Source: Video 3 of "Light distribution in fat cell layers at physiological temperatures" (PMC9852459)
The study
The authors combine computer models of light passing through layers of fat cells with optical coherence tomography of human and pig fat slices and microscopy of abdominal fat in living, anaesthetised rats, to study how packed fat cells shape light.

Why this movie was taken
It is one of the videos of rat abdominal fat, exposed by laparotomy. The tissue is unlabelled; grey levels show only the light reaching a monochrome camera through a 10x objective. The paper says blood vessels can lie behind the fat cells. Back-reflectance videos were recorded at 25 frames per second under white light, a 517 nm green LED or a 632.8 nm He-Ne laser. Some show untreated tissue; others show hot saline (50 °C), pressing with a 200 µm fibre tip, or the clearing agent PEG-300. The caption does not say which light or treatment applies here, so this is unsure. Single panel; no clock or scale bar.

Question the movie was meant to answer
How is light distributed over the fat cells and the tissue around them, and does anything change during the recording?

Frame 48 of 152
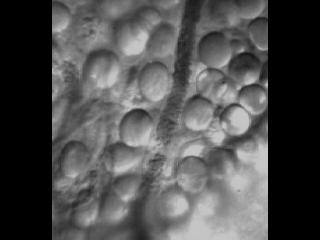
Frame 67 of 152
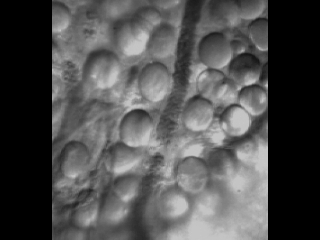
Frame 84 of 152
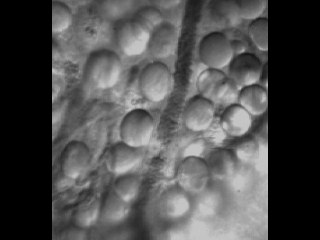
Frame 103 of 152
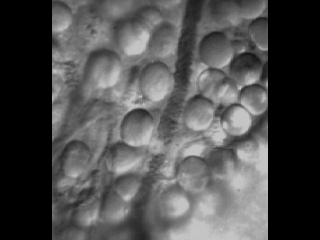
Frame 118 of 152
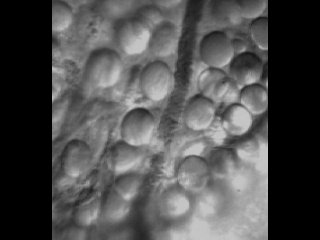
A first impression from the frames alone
One capillary falls from fast red-cell trains to near standstill within about a second and does not recover. Frames show dark trains changing the arch at the shoulder from frame to frame up to about frame 48. From about frame 70 the grains there look nearly the same in successive samples to the end. The vessel near the left edge keeps changing throughout, so a general loss of pressure is unlikely. Stop-and-go capillary flow is known in other tissues. The cause here is inferred only: a lodged white cell, tone at a feeding vessel, tissue strain, or blood taking another branch.

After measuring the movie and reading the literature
One fat-tissue capillary nearly stops while neighbours flow
In one movie of exposed rat abdominal fat, blood cells in 1 of 9 measured vessel stretches slow about 25-fold within roughly one and a half seconds and creep for the remaining few seconds, while the other 8 keep moving; why is unknown.

First, what is missing: the cause could not be tested, because the movie has no labelled cells, does not show the blocking site and holds a single event.

A fine capillary skirting a large round fat cell carries red cells in trains. For about 1.5 s they move at a median of 4.6 pixels per frame. They then slow to 2.2, 0.75 and 0.28, and creep at about 0.18 to the end, apart from a partial surge at 3.4 s. The space-time plot shows the streaks bending from steep to nearly flat, and the upper and lower halves slow together at about 1.6 s. Shuffled frames gave no consistent speed.

The obvious artefacts fail. Repeated frames were removed, drift was about a pixel or less, and focus beside the vessel did not change.

The slow-down is local: 1 of 9 measured stretches. Frame-to-frame change falls to 0.37 of its early value here (0.33-0.42), and lies between 0.91 and 1.17 in the other eight, including the sister arm at the junction. This measure shows continued motion in those eight, not equal speed. The left-edge vessel, where speed could be followed, mostly keeps 2.7-5.2 pixels per frame. The feeder stretch quietens too. A general loss of blood pressure is therefore not the explanation.

The cause stays open. A large bright, cell-poor stretch enters at about 1.0 s and leaves at about 1.5-1.6 s, just before the lasting slow-down, as expected if a white cell lodged downstream. Several measurements go against this: only 1 of 4 bright stretches was followed by a stall; flow dipped at 1.1-1.3 s, then recovered before failing; no lodged cell is visible; and crowding behind a plug could not be shown. A shift at the feeding junction is the main rival, but sister-arm activity does not rise and the feeder's brightness only returns to about its starting level.

This is the untreated green-light baseline, so hot saline is not responsible; surgery or anaesthesia may be. The paper text, supplement and in vivo figures I examined do not report it. It was seen in 0 of 4 other movies, none of which could have shown it.

Brief stalls of single capillaries are well known in brain; the nearest paper opened is PMC13334891. What is left as new is the tissue and a frame-by-frame onset. One event, about three seconds long: real, cleanly measured, and a new case of a known kind.

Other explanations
1. Change in pressure balance or cell supply at the feeding junction, blood taking another arm: about 0.25. For: the feeder stretch near (165,95) also quietens and the left arm keeps moving. Against: left-arm activity does not rise (0.99). The feeder's brightness is not clear support: it runs 191, down to 173, then up to 195, so its late value is close to where it started.
2. Tone at a feeding vessel or pericyte: about 0.15. For: second-scale decline. Against: no narrowing resolved; not testable at ~3 px width.
3. Tissue strain or compression: about 0.1. Against: drift ~1 px or less, neighbours unaffected.
4. Other or unresolved network fluctuation: about 0.1.
5. Artefact (focus loss, frozen frames, aliasing): under 0.05. Against: unchanged sharpness, streaks followed as they bend, neighbours moving in the same frames.
6. General pressure fall: under 0.03. Against: 8 of 8 other stretches keep moving.

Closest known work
Nearest opened: PMC13334891 (passages), review of brain capillary stalling: up to 3% of capillaries in healthy mouse cortex stalled at any moment, many brief, from white cells, red cells, platelets or fibrin. Same: one branch stalls among perfused ones. Left as new: the tissue (rat white fat, unlabelled) and a frame-by-frame speed course of one onset.
PMC12340613 (passages): oxygen during stalls in mouse cortex; differs in tissue and readout.
PMC8962364 (passages): stalling after pericyte loss, linked to leukocyte adhesion; brain, induced.
PMC8087980 (passages): rat spinotrapezius; stopped or impeded flow for at least 10 s counted as non-flowing, a cut-off our ~3 s record cannot reach.
PMC5919759 and PMC3224481 (abstracts only): lasting cortical obstructions; stopped and intermittent capillaries in sepsis.
Searches on adipose or visceral fat showed no paper tracking a single-capillary stall in white fat; they match titles and abstracts only.

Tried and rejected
Bright stretch as the trigger: only 1 of 4 bright stretches preceded the stall, so this was weakened. "Travels at its earlier speed" was dropped: it hesitates at ~1.2-1.3 s. "Feeder emptied of cells" was dropped: the brightness returns to about its starting value. Red-cell crowding: the centre line is ~7 grey levels darker late, but the profile also shifts sideways, so not attributable. A late second stall in the right capillary was not accepted: late/early change 1.03, inconsistent late speeds. Speeds in the left arm, lower loops, right horizontal and main vessel were too noisy or aliased; frame-to-frame change used there shows motion, not speed, so partial slowing in those vessels could be missed. No lodged body seen downstream.

